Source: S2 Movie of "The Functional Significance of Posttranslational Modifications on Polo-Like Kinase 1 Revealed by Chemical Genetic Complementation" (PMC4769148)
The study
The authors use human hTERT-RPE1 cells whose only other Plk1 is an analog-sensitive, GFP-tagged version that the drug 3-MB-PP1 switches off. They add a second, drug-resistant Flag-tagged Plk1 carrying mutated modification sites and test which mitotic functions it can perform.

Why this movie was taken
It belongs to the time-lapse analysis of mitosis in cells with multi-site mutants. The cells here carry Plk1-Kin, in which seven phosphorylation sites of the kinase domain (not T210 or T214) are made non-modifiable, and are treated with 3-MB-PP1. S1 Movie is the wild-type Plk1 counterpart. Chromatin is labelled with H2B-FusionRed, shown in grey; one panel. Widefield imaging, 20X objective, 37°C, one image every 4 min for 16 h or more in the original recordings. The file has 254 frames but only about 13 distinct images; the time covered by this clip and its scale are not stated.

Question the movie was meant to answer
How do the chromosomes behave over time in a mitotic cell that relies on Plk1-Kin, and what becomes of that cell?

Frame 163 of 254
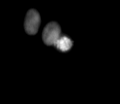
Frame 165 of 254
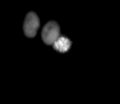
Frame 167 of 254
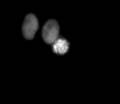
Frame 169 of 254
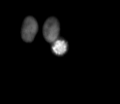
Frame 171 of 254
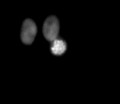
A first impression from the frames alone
Plk1-Kin appears to support chromosome alignment but not plate maintenance. The earlier notes record condensation near frame 33, an edge-on plate at about 36-57, then loss of chromosomes from both faces by 71. I cannot recheck this on the sheets, which show only frames 163-175. From other work, Plk1 inhibition in RPE1 can give the same align-then-collapse sequence. The mutant may therefore provide only what residual activity already provides. Alternatively, the non-modifiable kinase-domain sites may matter chiefly for keeping kinetochores attached or centromeres intact under tension. A third reading is that the analog-sensitive kinase was not yet fully silenced when this cell aligned.

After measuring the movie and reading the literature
Aligned chromosomes scatter in one Plk1-Kin cell
One human cell relying on a mutant Plk1 lined up its chromosomes within about 20 minutes, held them for over an hour, then lost the alignment and stayed arrested, much as described for cells whose Plk1 is switched off; a second cell in the same movie divided.

The title needs narrowing first. Of two mitotic cells in this movie, both form a plate and one loses it; the other divides. The tests that would show a cause (pole and centromere markers, activity-matched inhibition, filmed no-rescue cells) cannot be run on these data.

The sequence itself is real. The movie has 254 different frames. At 4 min per frame, the first cell breaks its envelope at frame 33 and has a tight plate by frames 37-38. The shape is steady through about frame 56 (width ratio 0.452 +/- 0.016). From frames 56-60, 92-108 min after breakdown, chromatin leaves both faces, more on one side. A bright core lasts until frame 69 and is gone at frame 71 (152 min). Where the mass could be measured afterwards, 103 to 116 of 184 frames, it never resembles a plate (minimum ratio 0.74); the rest touch or overlap a neighbour. A tilted plate is therefore unlikely as the whole cause, but a sudden spindle failure in the last step remains possible.

Evidence against a general maintenance failure comes from the same movie. The second cell enters at frame 241, about 16 h into the recording, keeps a plate without widening for nine frames and divides at frame 253. Its plate, like the wild-type one (S1), is too brief to test maintenance past an hour. It also shows that late entry in drug does not abolish alignment, which weakens the idea of slow silencing, assuming it is the same line.

Reduced Plk1 activity is the likeliest cause, by inference. The authors report some loss of catalytic activity and rescue of centrosome separation, and the Plk1-Kin mitotic index lies between wild type and no rescue (Fig 5C). The nearest paper opened, PMC6599003, shows that nearly 80% of BI2536-treated RPE1 cells align then collapse, and that 3-MB-PP1 on analog-sensitive PLK1 recapitulates it. Delay alone is less likely on timing: 362 +/- 62 min in RPE1 under a CENP-E inhibitor. The compact ball at the end does not clearly match the published 'Fig-8'.

The source paper pictures this cell, as far as the eye can match it: Fig 6A middle row shows a plate at 36 min, a misaligned chromosome at 116 min and a scattered mass at 852 min. The text calls this a congression defect and does not separate forming from keeping a plate. What is left as new is small: one hypomorphic-mutant cell with a known PLK1 phenotype. Re-scoring plate lifetime in the 79 or more recorded cells would decide whether it is typical.

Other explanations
1. Cohesion fatigue from delay alone, about 15%. Seen against it: RPE1 under CENP-E inhibition scattered at 362 +/- 62 min after NEBD, against 92-152 min here. But HeLa took 164 +/- 50 min, the stimulus differs and one cell cannot fix a distribution.
2. Spindle collapse or plate tilt, about 8%. The final loss takes one or two frames, which suits a fast reorientation or spindle failure better than gradual shedding alone. Against tilt as the whole cause: shedding is seen edge-on for about 13 frames first, and no plate shape returns in 103-116 of 184 frames. Spindle failure cannot be tested without a pole marker.
3. Analog-sensitive kinase not yet silenced at alignment, about 5%. Entry was about 128 min into the movie with drug added beforehand (interval not stated). The reader's own refuting condition, late-entering cells that never form a plate, is not met: 1 of 1 late-entering cell (about 16 h) forms one. It does not exclude early residual activity in the first cell.
4. A role of the seven sites separate from kinase activity, about 7%. No activity-matched control; untestable here.

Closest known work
PMC6599003 (opened), the nearest: in RPE1, PLK1 inhibition spares metaphase establishment but not maintenance; recapitulated with 3-MB-PP1 in PLK1as cells; centromere disintegration by BLM/PICH. Same: cell type, chemical genetics, align-then-collapse. Differs: full inhibition, not a kinase-domain phospho-site mutant; Fig-8/polo pattern, not an evident ball. Left as new: only that one Plk1-Kin cell shows the sequence, which Fig 6A already pictures.
PMC3149067 (opened): scattering after long metaphase; 362 +/- 62 min in RPE1, 164 +/- 50 in HeLa, under CENP-E inhibition.
PMC7803464 (opened): Plk1-astrin and plate maintenance in MG132-arrested HeLa; first chromosome loss at 434 min (WT) vs 246-311 min (N-terminal deletion or Plk1-binding mutant).
PMC6816413 and PMC10491399 (not opened; search abstracts): commentary on the first; partial PLK1 inhibition and kinetochore sensitivity.

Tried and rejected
Repeated or spliced frames: none. Tilt or face-on plate as the whole cause: rejected for the measured frames; 68-81 of 184 late frames could not be measured. Threshold dependence: onset f56 or f60. Same width test on the second cell: no widening, so this result does not support a general maintenance failure. WT as maintenance control: unusable, plate too short. Dimming of the nucleus over f1-24: not pursued, nucleus partly cut by the edge and focus unknown. BI2536 plate durations are only in graphs of PMC6599003 and were not obtained as numbers.

